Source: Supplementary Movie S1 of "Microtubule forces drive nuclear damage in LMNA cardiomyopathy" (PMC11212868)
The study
The authors develop an imaging assay in isolated, beating adult heart muscle cells to measure how sarcomere length changes relate to nuclear deformation, and test the roles of the nuclear lamina, the LINC complex (which links cytoskeleton to nucleus) and microtubules.

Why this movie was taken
It introduces the assay. A live, isolated adult rat cardiomyocyte, with no perturbation mentioned, is electrically stimulated at 1 Hz. SiR-actin labels the sarcomeres (magenta) and Hoechst labels DNA, marking the nucleus (cyan); the colours are inferred from the paper's figure and the frames. Single panel, one optical plane (2D Airyscan imaging), close-up of one nucleus and the surrounding sarcomeres. There are 195 frames; the printed clock runs from 00:00 to 00:04.246, read as about 4.2 s, or roughly 22 ms per frame. The paper states 90 frames per second for the assay, which does not match this clock. Scale bar 2 µm.

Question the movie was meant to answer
During electrically stimulated beating, does the nucleus change in length, width or position, and how does any change relate in time and size to that of the nearby sarcomeres?

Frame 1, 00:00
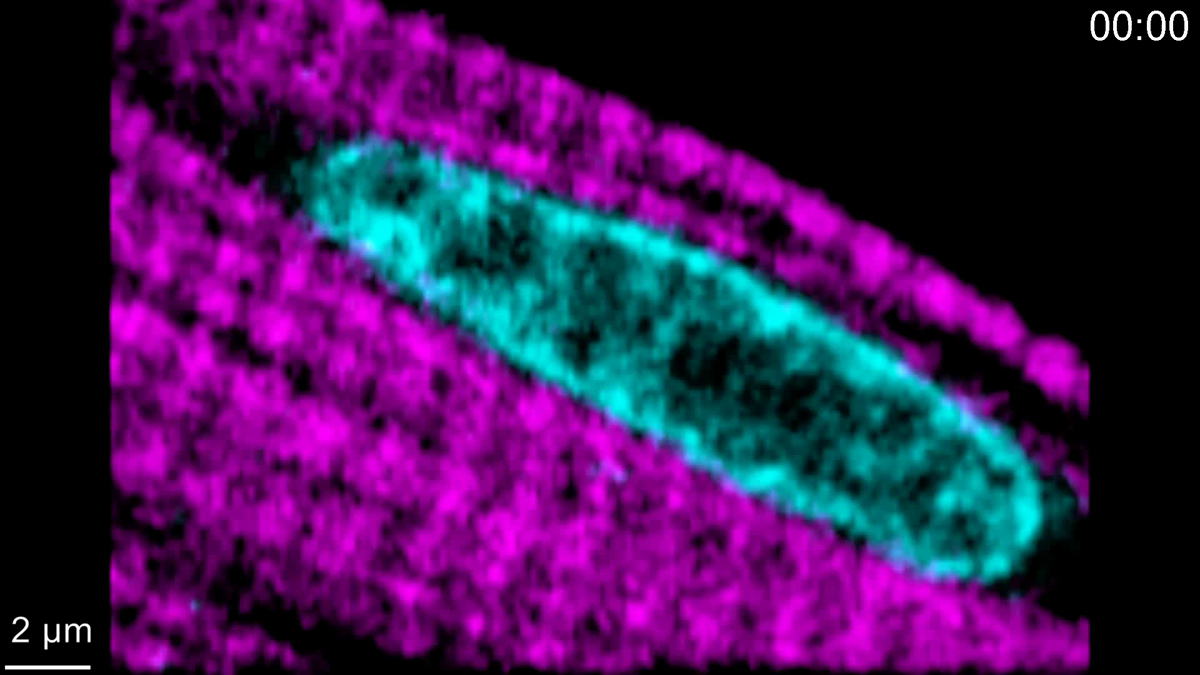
The system is a mechanical one: a nucleus lodged among the contractile myofibrils of an adult rat heart cell. In cardiomyocytes generally, each electrical stimulus triggers calcium release, myosin pulls the thin filaments inward, and sarcomeres shorten before relaxing as calcium is removed. The nucleus could feel this through LINC complexes joining its lamina to the cytoskeleton, through microtubules, or simply by being squeezed by its surroundings. The experiment asks how much sarcomere strain reaches it, and when.

Here the nucleus lies parallel to the myofibrils, roughly 19 µm long and 4.5 µm wide, with myofibrils along both flanks and only about 2 µm of cytoplasm between it and the cell edge. SiR-actin resolves that outermost myofibril into beads, probably one per sarcomere, spaced about 1.7 µm. The actin-poor pockets at both nuclear poles probably hold mitochondria, which pack tightly at the longitudinal poles of cardiomyocyte nuclei (PMC9527904), so the ends may be coupled differently from the sides. Hoechst is concentrated at the nuclear rim, consistent with compact chromatin against the lamina, and the dim interior patches may include nucleoli.

The nuclear outline is smooth and elongated, without obvious buckling. One frame cannot establish whether the cell is at rest or partly contracted, so these lengths are only a starting reference.

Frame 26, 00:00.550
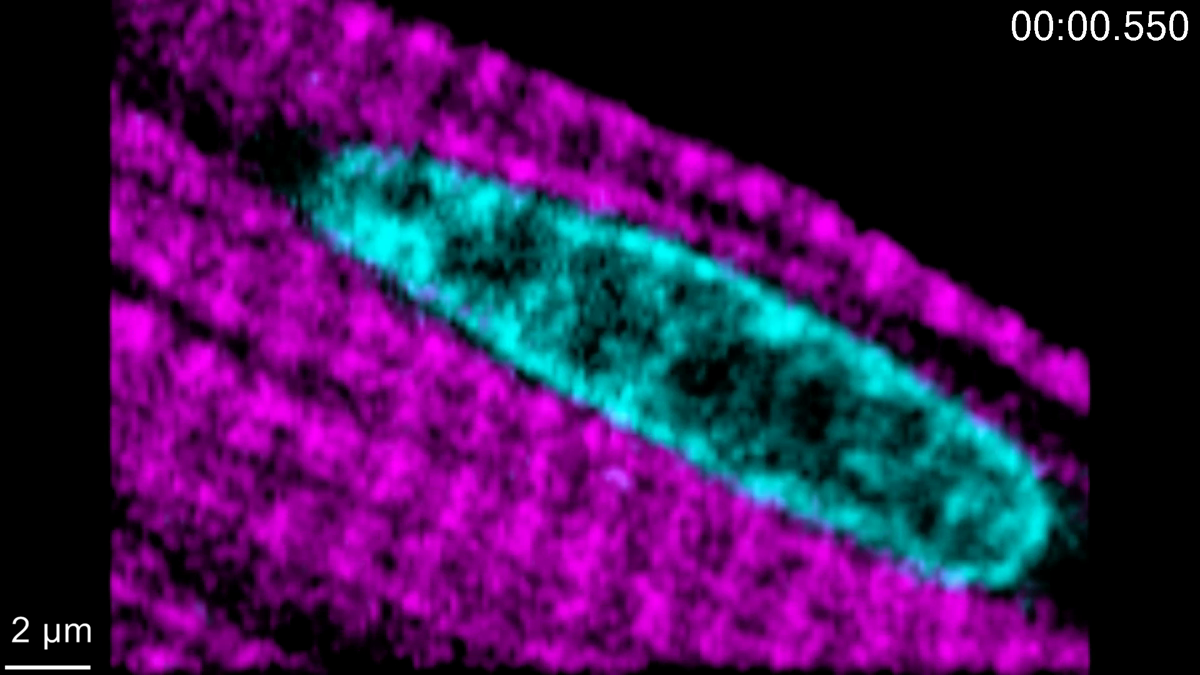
The cell appears to be in the relaxed phase between stimuli. No twitch is visible in this half second. The edge myofibril keeps roughly the same bead spacing, about 1.7 µm, and the nucleus stays close to 19 µm long with no clear change in width. A twitch in a rat cardiomyocyte typically lasts a few hundred milliseconds, so one is unlikely to have been missed. At 1 Hz, a quiet interval this long is plausible, with calcium presumably low and few crossbridges pulling.

The nucleus does shift slightly, by about 0.2 µm, mostly along its long axis. Most of this occurs in roughly the first 90 ms, and the beads of the adjacent edge myofibril move by a similar amount in the same direction. Nucleus and myofibril are therefore carried together with little measurable strain. This may be the tail of an earlier relaxation, though slight whole-cell drift would look the same. The starting lengths now look like a probable diastolic baseline.

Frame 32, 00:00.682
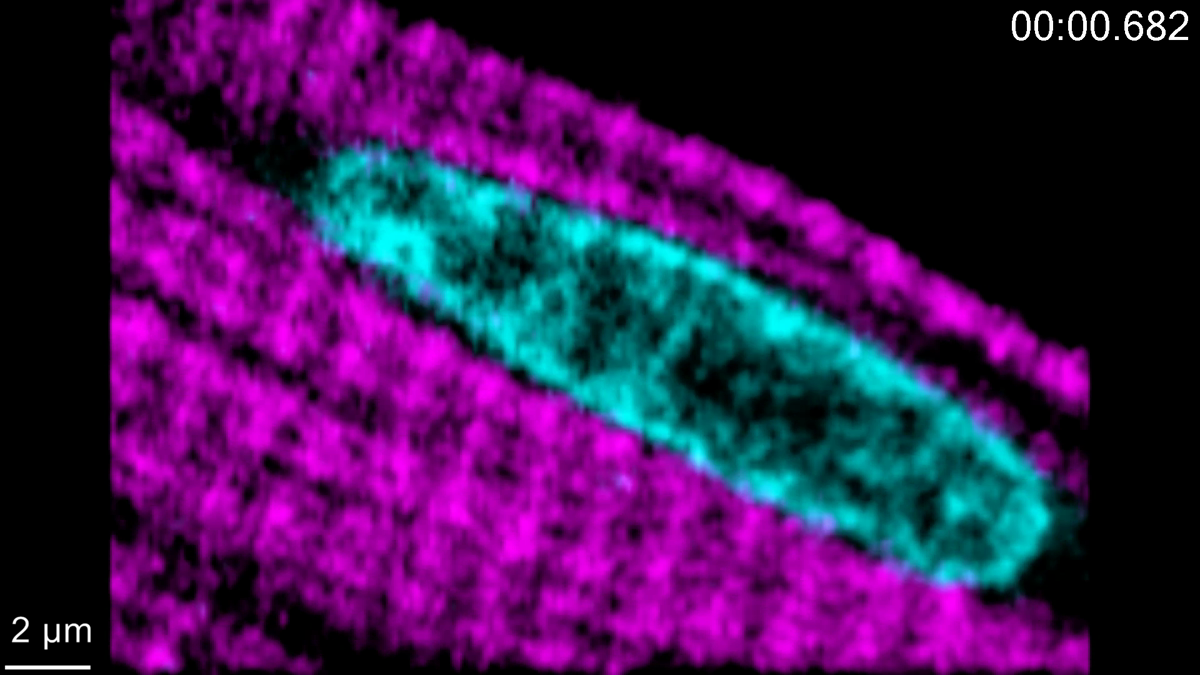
The cell is still in diastole, and its nucleus and sarcomeres are both holding their resting lengths. Over these 130 ms the two nuclear poles stay in place to within about 0.1 µm, under 1% of nuclear length, and the nucleus does not measurably widen. The actin beads of the edge myofibril keep their positions and spacing beside it. Calcium is presumably low and few crossbridges are cycling, so the myofibrils give the nucleus no new deformation to follow.

This stillness makes steady whole-cell drift a less likely cause of the small early shift, and fits somewhat better with the tail of a previous relaxation, although a brief drift that then stopped remains possible. The fine Hoechst and SiR-actin textures flicker from frame to frame without a consistent direction, as expected from noise at this imaging speed, so they are not evidence of chromatin or sarcomere rearrangement. The diastolic baseline is now firmer, but coupling remains untested until the cell twitches.

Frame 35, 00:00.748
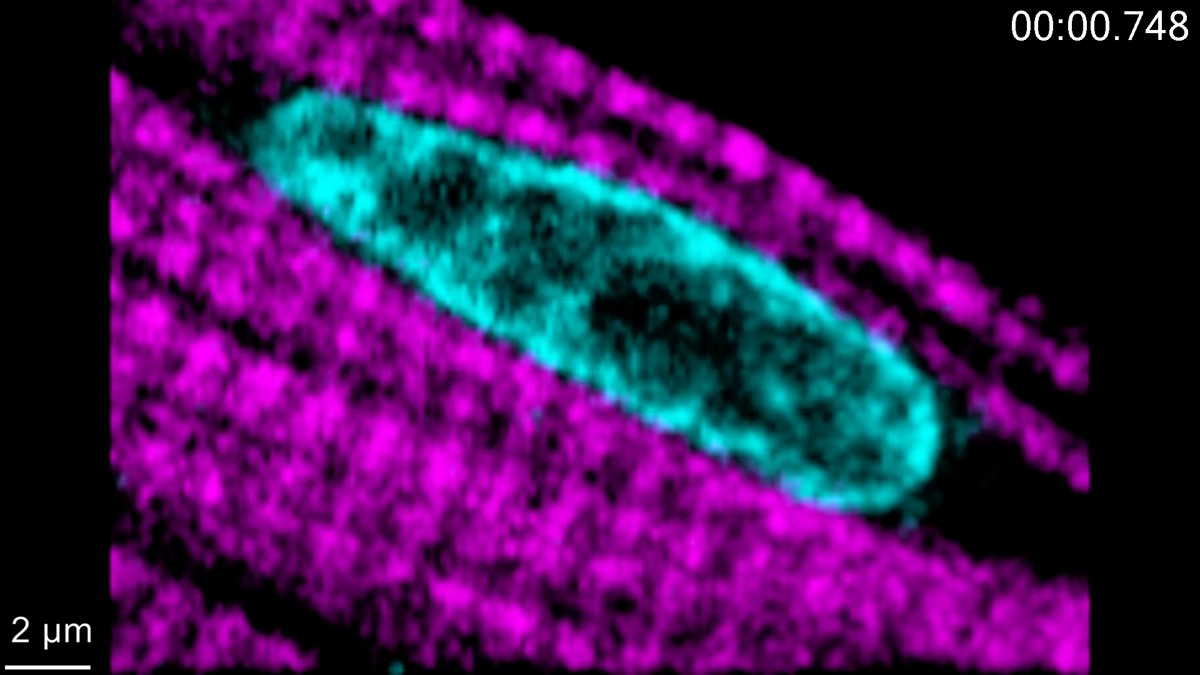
The cell has begun to twitch, and its nucleus is carried along, shortened and widened. Presumably calcium released after the stimulus has engaged crossbridges. Edge-myofibril bead spacing falls from about 1.7 to 1.6 µm, roughly 8–9%, while the nucleus shortens from about 19 to 18 µm, some 6–7%, and widens by about 4%, well above the resting fluctuation. The nucleus therefore takes up much, but perhaps not all, of the local strain, and bulges sideways as it is compressed lengthwise.

Both poles travel the same way along the myofibrils, one by nearly 2 µm and the trailing one by about 3 µm. This gradient is expected if the nucleus sits away from the cell's mechanically stationary point. The cell edge also moves outward by about 0.7 µm, the nucleus by about 0.5 µm and the deeper myofibrils by about 0.4 µm. That graded shift means the cell thickens as it shortens, in line with other paced cardiomyocytes (PMC3136939), although some whole-cell swing may be added.

Shortening is already visible by 0.704 s, and motion slows by 0.748 s without stopping. No lag behind the sarcomeres can be resolved. Smooth widening fits axial compression, but LINC pulling, microtubules and squeezing by neighbouring structures cannot be separated here.

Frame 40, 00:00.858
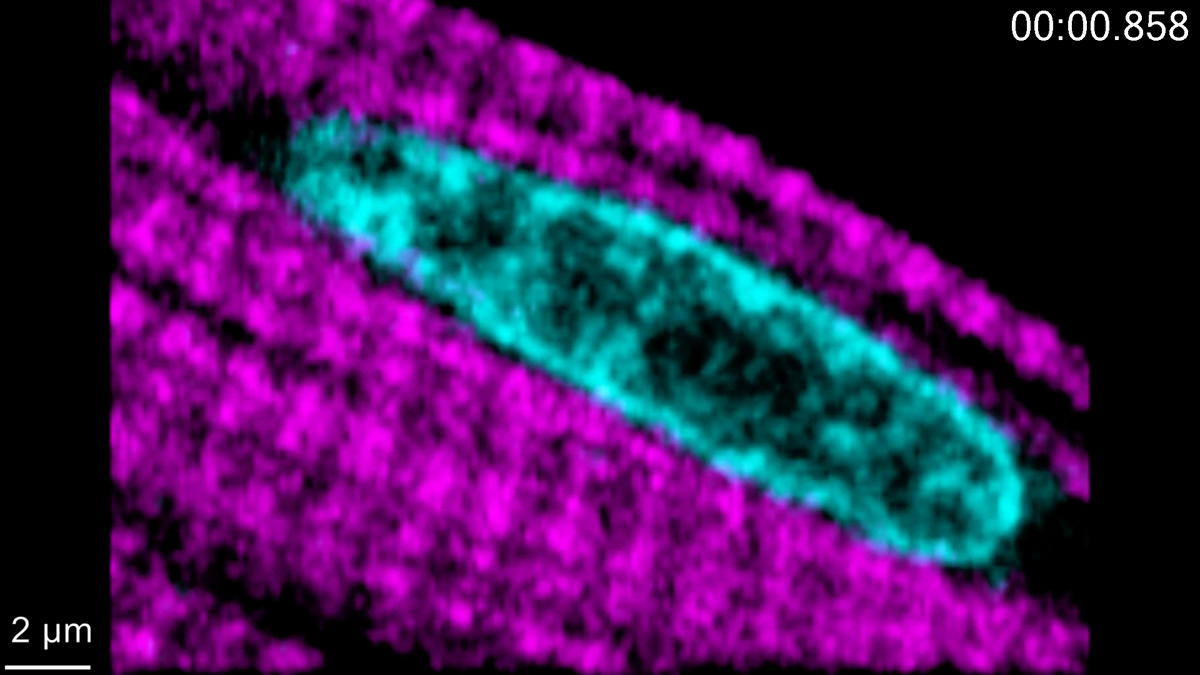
The twitch passes its peak and the cell relaxes, presumably as calcium is pumped back into the sarcoplasmic reticulum and crossbridges detach. The nucleus stays at its shortest, about 17.7–17.9 µm, until roughly 0.79 s while both poles creep another 0.6–0.7 µm in the direction of contraction. Its width peaks at the same time, nearly 5% above rest. It then reverses, most rapidly between 0.81 and 0.86 s, returning to about 19 µm and slimming again. Edge-myofibril bead spacing, at its smallest about 1.56 µm near 0.77 s, is also back near 1.7 µm, so nuclear and sarcomere strain recover together with no resolvable lag.

The pole that moved farther in contraction also returns farther, about 3 µm against 1.5 µm. By 0.858 s the nucleus has nearly its resting length but is still about 0.8 µm short of its resting place, so it is probably still being carried back by relengthening sarcomeres elsewhere. The cell edge and nucleus, displaced outward by 0.7–0.9 µm at the peak, move back inward with relaxation.

The nucleus keeps its broad interior pattern and smooth outline, consistent with elastic recovery, although myofibrils could also stretch it back. Nuclear shortening and recovery take under 200 ms, but the return of position is not yet complete.

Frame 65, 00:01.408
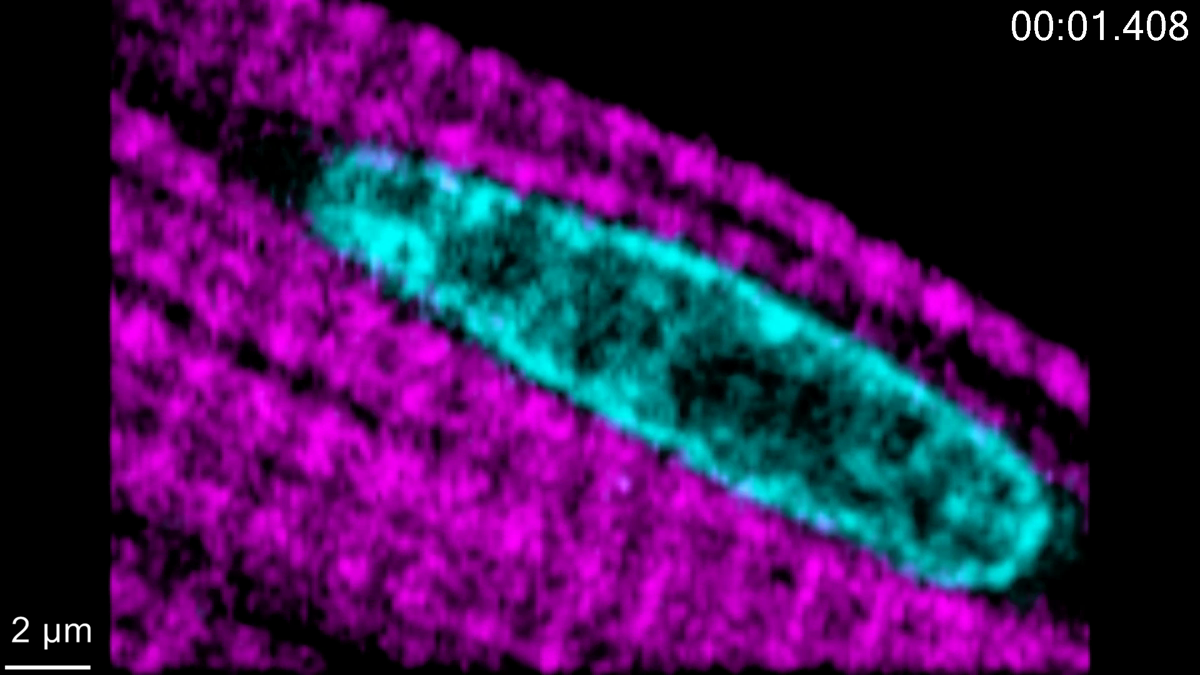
The cell completes its relaxation slowly and settles into diastole. The nucleus, already back near 19 µm, travels a further 0.8–0.9 µm along the myofibrils, covering roughly two-thirds of that by 0.946 s and nearly all by 1.144 s, then stays almost still. Both poles move by similar amounts and the edge-myofibril beads travel with them, still about 1.7 µm apart. The nucleus is thus carried with little measurable strain, probably by small residual relengthening summed over many sarcomeres between here and the cell's stationary point, as the last crossbridges detach and elastic elements such as titin recoil.

The whole mechanical cycle therefore lasts about 450 ms, more than twice as long as the nuclear shortening within it. At 1 Hz, the movie's start would fall about 300 ms after a previous twitch began, so this slow tail strengthens the reading of the small early shift as late relaxation. The nucleus returns to its pre-twitch length and width within about half a percent and keeps its broad Hoechst pattern, showing no residual deformation.

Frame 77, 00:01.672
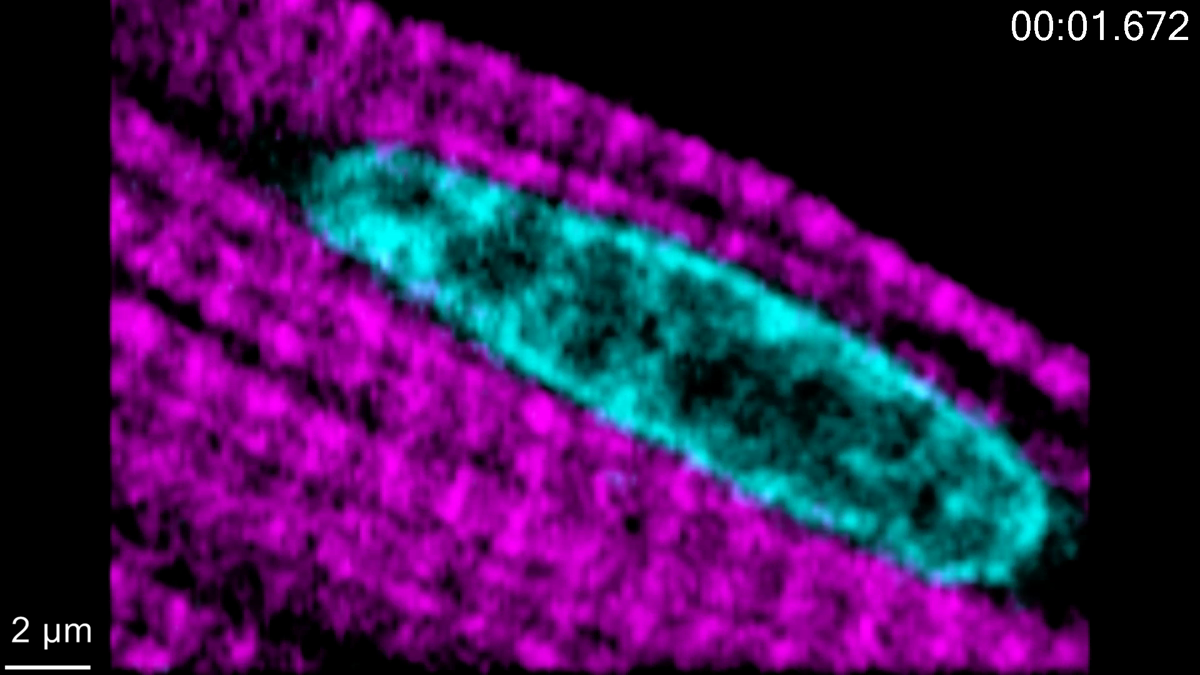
The cell rests in diastole, with its nucleus and myofibrils holding the state they reached after the last twitch. Over these 260 ms the nucleus stays about 19 µm long with no measurable change in width, and both poles remain in place to within roughly 0.1–0.2 µm. The beads of the edge myofibril likewise keep their positions and their spacing near 1.7 µm. SiR-actin texture in the deeper myofibrils changes from frame to frame without consistent direction, so it shows no local contraction.

The slow tail of relaxation has therefore ended. The nucleus has regained its pre-twitch length and keeps it, with no sign of delayed creep at this resolution, which supports essentially complete shape recovery within one beat, though it does not reveal what restores the shape. The last twitch began around 0.70 s, so if the cell follows the 1 Hz pacing, the next should begin almost immediately and test whether the response repeats.

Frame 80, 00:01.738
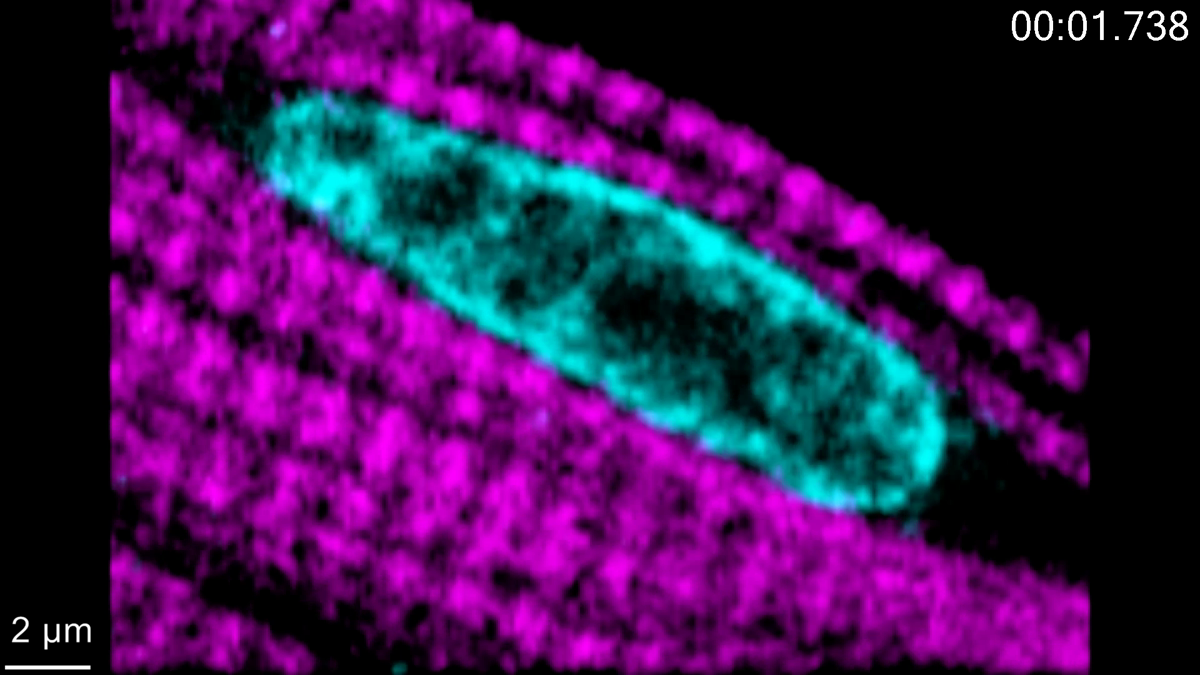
The cell twitches again on schedule, presumably as a new stimulus releases calcium, and its nucleus repeats the earlier response. The nucleus shortens from about 19 to 17.8 µm, roughly 7%, and widens by about 3%, while edge-myofibril beads close from about 1.7 to 1.6 µm, roughly 8–9%. The trailing pole again travels farther, about 3 µm against 1.6 µm, and the cell edge and nucleus again shift outward by half a micrometre or more as the cell thickens.

In the first 22 ms the trailing pole moves about 1.2 µm and the leading pole only a few tenths, which looks like compression before transport. Much of this contrast is probably line-scan timing, because the trailing pole is recorded roughly 10 ms after the leading one in each frame. With that allowed for, shortening and transport build up together, compression only slightly ahead, and no travelling load or lag behind the sarcomeres can be claimed.

The two twitch onsets are about 0.99 s apart, which fits 1 Hz pacing and supports the printed clock over 90 frames per second. The close match also suggests reproducible, largely elastic coupling, without identifying the linkage.

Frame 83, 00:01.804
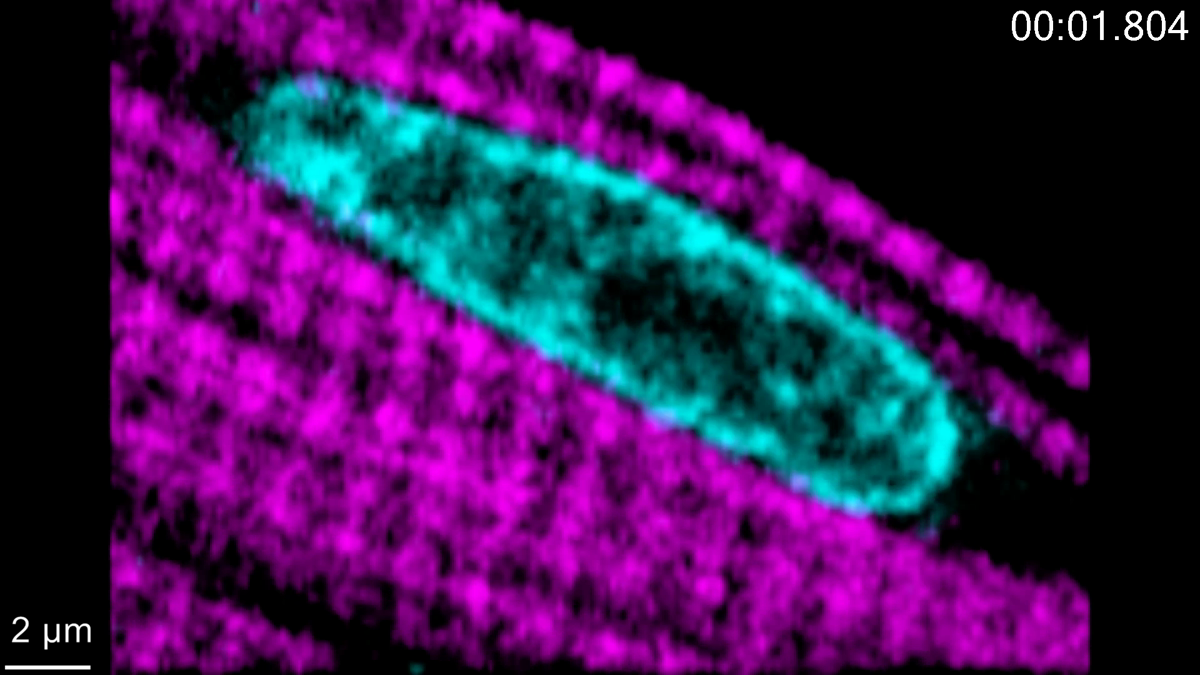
The twitch reaches its peak and the cell starts to relax, presumably as calcium is pumped away and crossbridges detach faster than they form. Until about 1.78 s contraction still carries the nucleus roughly 0.4–0.5 µm farther, while its length stays near 17.7–17.9 µm and its width rises to nearly 5% above rest. Transport therefore continues slightly after most of the compression is complete, probably because sarcomeres elsewhere are still shortening.

The nucleus then relengthens to about 18.5 µm by 1.804 s. In the last 22 ms its trailing pole moves back roughly 0.8 µm, but the leading pole only 0.1–0.2 µm. The trailing pole has farther to return, as expected if it lies farther from the cell's stationary point, and it is also recorded later in each frame, so whether it turns round first is not resolved. Edge-myofibril beads spread from about 1.55 to 1.63 µm, so both strains are partly released together, with no resolvable lag.

Reversal comes roughly 100 ms after onset, as in the first beat, and the broad Hoechst pattern persists. This supports repeatable, largely elastic deformation, but recoil and re-stretching by myofibrils remain indistinguishable.

